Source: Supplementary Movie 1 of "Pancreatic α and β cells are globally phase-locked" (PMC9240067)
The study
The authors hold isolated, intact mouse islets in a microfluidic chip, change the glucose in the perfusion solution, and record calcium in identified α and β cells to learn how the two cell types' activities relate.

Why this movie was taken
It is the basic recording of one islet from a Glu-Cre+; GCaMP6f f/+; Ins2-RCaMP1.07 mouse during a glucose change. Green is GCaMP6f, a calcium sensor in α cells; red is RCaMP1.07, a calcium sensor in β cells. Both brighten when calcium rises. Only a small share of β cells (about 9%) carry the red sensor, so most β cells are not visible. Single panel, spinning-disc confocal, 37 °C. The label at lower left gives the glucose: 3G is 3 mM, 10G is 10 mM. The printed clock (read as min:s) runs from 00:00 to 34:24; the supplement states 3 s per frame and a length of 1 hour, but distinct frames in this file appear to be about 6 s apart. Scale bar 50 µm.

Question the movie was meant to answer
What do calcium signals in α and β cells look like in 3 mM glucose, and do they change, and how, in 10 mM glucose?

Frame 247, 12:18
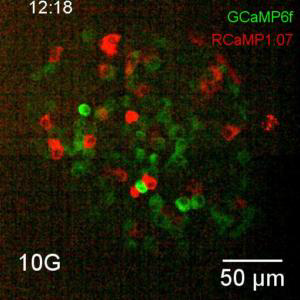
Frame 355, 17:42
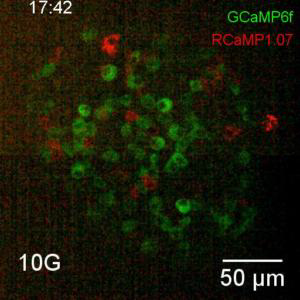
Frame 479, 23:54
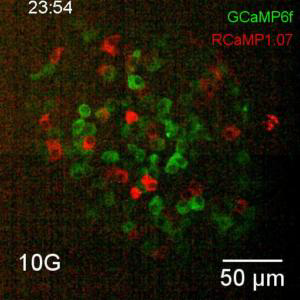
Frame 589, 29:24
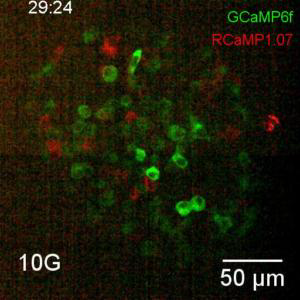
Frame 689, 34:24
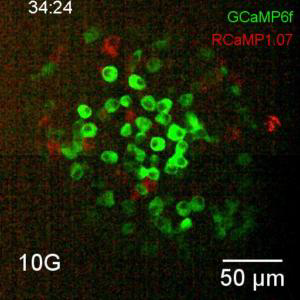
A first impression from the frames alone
Some α cells that look nearly silent at 3 mM glucose become the strongest pulsers at 10 mM. Seen: the ring-shaped α cell right at the centre, and several around it, are barely visible in the sampled 3 mM frames. They are among the brightest in the pulses at 13:48, 14:42, 26:30, 27:30, 28:30 and 34:24. Established: α cells are expected to be most active at low glucose. Inference: there may be a high-glucose-recruited α subset rather than one population changing rhythm. Rebound from inhibition, cAMP or ER calcium loading, or a slow focus change as the islet swells are alternatives. The faint cell map stays similar in quiet frames such as 31:24, so a large focus change is less likely.

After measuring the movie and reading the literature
Quiet alpha cells become strong pulsers in glucose
In one islet, 9 of the 36 glucagon cells that pulse strongly in high glucose showed no detectable calcium event in the preceding minutes of low glucose, a real pattern that the source paper already plots and its supplements already count.

Two tests limit this report. Whether the quiet cells form a separate class came out undecided, and whether they fall silent again in 3 mM cannot be tested, because no movie returns to 3 mM and no other movie has a 3 mM segment.

The reader saw α cells that seem silent in 3 mM glucose and pulse strongly in 10 mM. I took traces for 58 α cells from every decoded image. Of 36 strong pulsers at 10 mM, 9 had no detectable event in about 7 min of 3 mM, 14 had one to three and 13 had more. A uniform population would give about one silent cell, and is rejected at four thresholds. The same detector finds up to 14 events in other cells in that window. Resting brightness of the quiet cells is steady (0.98), and haze in gaps is 6-9 grey levels against pulses of 64-156, so neither focus nor bleed-through explains them.

The wording needs narrowing. The named centre cell fired eight times at 3 mM between the stills. Silent cells are not the strongest: 3 of the top 12, with the same median amplitude as active cells (122 and 117). They are not clustered in space. Their delay behind β cells has the same median, 21 s, but tends to be slightly later (p=0.012).

Seen, then, is wide variation in low-glucose activity among cells that share one high-glucose rhythm. The cause is untested. A graded range and two classes fit the counts equally well. The authors report that isolated single α cells can also respond only to 10 mM (29 of 104), so rebound from β cells is not required, though it may set timing in the islet. Mislabelled cells are too rare by the authors' staining to supply all nine.

The source paper already has this result. Fig. 2f, from this islet, labels cells '3 G active and inactive' that later pulse. Supplementary Fig. 5d shows and counts such cells (14 of 80). The review file shows traces (Fig. R4) and counts 47 of 198 cells in 12 islets. PMC3471958 earlier noted quiescent and excited α cells at low glucose. What is left as new is small: equal amplitude of quiet and active cells in one islet.

A fall in pulse height from centre to rim in this islet was absent in Movie 3 and, in raw amplitude, in Movie 4; I do not claim it more widely.

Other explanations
1. A distinct glucose-recruited α subset. For: two-class count model fits as well as a graded one; slight later lag (p=0.012); authors find 14 of 80 isolated cells keep the pattern in two rounds. Against: 14 of 36 strong cells fall between (1-3 events), same amplitude, no clustering; 14 of 80 isolated cells changed pattern. About 0.4 as a stable property, mechanism unknown.
2. 3 mM window too short (about 7 min). Very slow or bursty cells could look silent. A uniform rate is rejected; unequal slow rates are not. Explains some of the 9; about 0.3, overlapping with the best explanation.
3. Mislabelled β or δ cells. Authors' staining: 2% insulin, 3% somatostatin, or about 1-3 of 58. Movie 2 lag of 21-24 s behind β argues against β identity. But 2 of the 9 (J, G) have a strong early response and one (x) a weak one; the authors call such cells 'excited α cells'. δ identity of single cells cannot be excluded. About 0.05 for the group.
4. Focus or swelling: resting brightness 0.98 in the quiet cells; <0.03.
5. Bleed-through: 6-9 grey levels in gaps against 64-156; excluded for strong cells, not for weak ones.
6. Still-frame sampling: true of the named centre cell, not of the 9.
7. Rebound, cAMP or ER loading: no test possible; rebound from β inhibition is not necessary, given isolated cells.

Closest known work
PMC9240067, the source (opened): same islet, same observation, plotted and counted (47 of 198 in islets; 29 of 104 isolated). Left as new: only that, in this one islet, zero-event and active cells have equal 10 mM amplitude, and that a uniform rate is rejected. Small.
PMC3471958, Le Marchand and Piston 2012 (opened, passages only): some α cells excited and others quiescent at low glucose in intact mouse islets. Same: heterogeneity at low glucose. Differs: no match of 3 mM silence to 10 mM pulsing in the passages read.
PMC11820133, PMC9506623 (search openings only): β-cell subgroups.

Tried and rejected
Automatic ROIs merged touching cells; re-seeded by hand. Spatial clustering of 3 mM-silent cells: absent. Larger 10 mM amplitude in silent cells: absent at four cut-offs. Graded against two classes: undecided, so my first statement that they are not a separate class is withdrawn. Equal lag: medians equal but distributions differ, p=0.012, so 'same delay' is narrowed. Lags at 6 s sampling gave aliased values of -12 s; Movie 2 at 3 s used instead. Centre-to-rim gradient: not in other islets.

